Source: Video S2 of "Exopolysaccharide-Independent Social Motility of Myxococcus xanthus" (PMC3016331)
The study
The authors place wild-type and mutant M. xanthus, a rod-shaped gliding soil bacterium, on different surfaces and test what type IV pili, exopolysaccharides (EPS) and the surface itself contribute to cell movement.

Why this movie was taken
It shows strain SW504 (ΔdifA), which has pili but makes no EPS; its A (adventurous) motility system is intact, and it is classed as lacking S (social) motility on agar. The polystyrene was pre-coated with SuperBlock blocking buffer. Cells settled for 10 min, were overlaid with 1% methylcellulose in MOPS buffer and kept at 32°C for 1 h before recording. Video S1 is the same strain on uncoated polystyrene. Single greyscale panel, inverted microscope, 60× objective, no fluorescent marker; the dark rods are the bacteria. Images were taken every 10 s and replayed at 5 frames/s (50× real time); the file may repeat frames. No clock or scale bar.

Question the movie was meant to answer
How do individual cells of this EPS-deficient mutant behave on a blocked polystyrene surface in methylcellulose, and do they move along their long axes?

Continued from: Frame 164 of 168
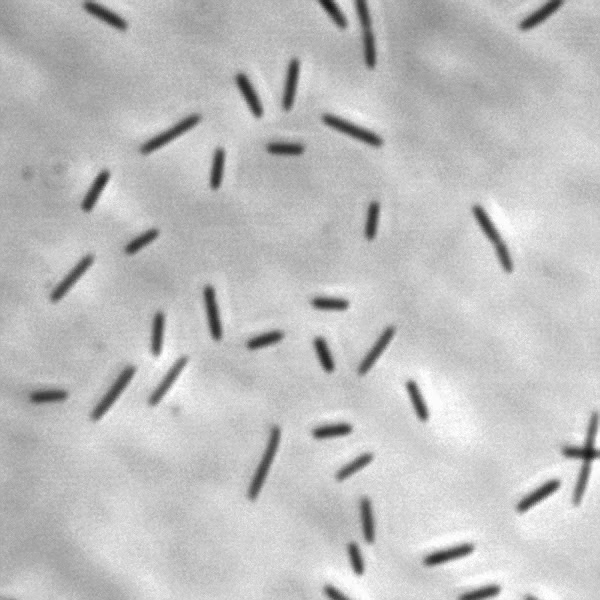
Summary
In M. xanthus, polar type IV pili attach, retract and pull the rod pole-first, while A-motility complexes can drive single cells along a surface. These SW504 cells lack EPS but keep both machineries. The file repeats each image four or five times, so its 168 frames hold only 36 images, about 6 min at 10 s each. Throughout, most rods stayed on the blocked surface, lying flat and rocking or pivoting about loose contacts. Axial jumps appeared from the start (frames 2–35, up to about 1.3 min), one of them out and straight back. Larger runs followed in the lower group by frame 49 (about 1.8 min) and in a short arc rod by frame 87 (about 3.2 min), which jumped about 1.2 body lengths in 10 s, ran on, then nearly stalled. One rod crossed another by frame 54 (about 2 min), and the pair moved jointly, forward and back, from frame 97 (3.5 min). Several rods reversed or recoiled at frames 116–159 (about 4–5.7 min), and pivoting dominated at frame 164.

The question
Individual EPS-less cells do move along their long axes on blocked polystyrene in methylcellulose, in brief steps, but rarely. About 98% of 10 s steps were under a fifth of a cell length, and only two of 28 rods that stayed clear of the edge ended more than a length from their start. Neighbours usually held still or moved differently, so bulk flow is unlikely. On uncoated polystyrene (Video S1), the same strain was far more mobile: about half of the area covered by cells changed every 10 s, against about a tenth here, and many cells stood on end, whereas none does here. Blocking therefore goes with strongly reduced movement, probably by hiding sites that pili grip. The movie does not identify the motor. Abrupt jumps, reversals and recoil fit pilus retraction better than steady gliding, and A motility is reported inactive in 1% methylcellulose [PMC4731782], but pili are unseen; a pilus-deficient control would settle it. In Video S7, a ΔaglZ strain with an intact EPS pathway, lacking A motility, still had a cell that travelled on a blocked surface, so axial travel there does not need A motility.

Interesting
First, many gains were undone. A short arc rod shuttled out and back (frames 1–6), then outward and inward again (78–92); an oblique rod lost a one-third-length jump within 20 s (130–140); a lower-group rod went outward to frame 111 and returned at 145–159; the kinked top rod crept in and left in one step (150). Pili may have pulled from alternate poles, or tension may have recoiled on elastic contacts. I am sure of the reversed travel, not its cause. Labelled pili, PilB/PilT localization and a frz mutant could separate these.

Second, the crossed rods moved together without EPS, forward at frames 97, 116 and 145 and backward at 121, yet slid and swung. Pili or another surface adhesin could link them, or drag could. Coupling is clear; its basis is a guess. Pilus labelling and a ΔdifA ΔpilA strain would help.

Third, pivots sat at a pole in some rods (frame 121) but near mid-cell in another (frame 164), suggesting that attachment sites differ. Confidence is moderate. TIRF or interference-reflection imaging of contacts, with pilA and agl mutants, could locate and identify them.

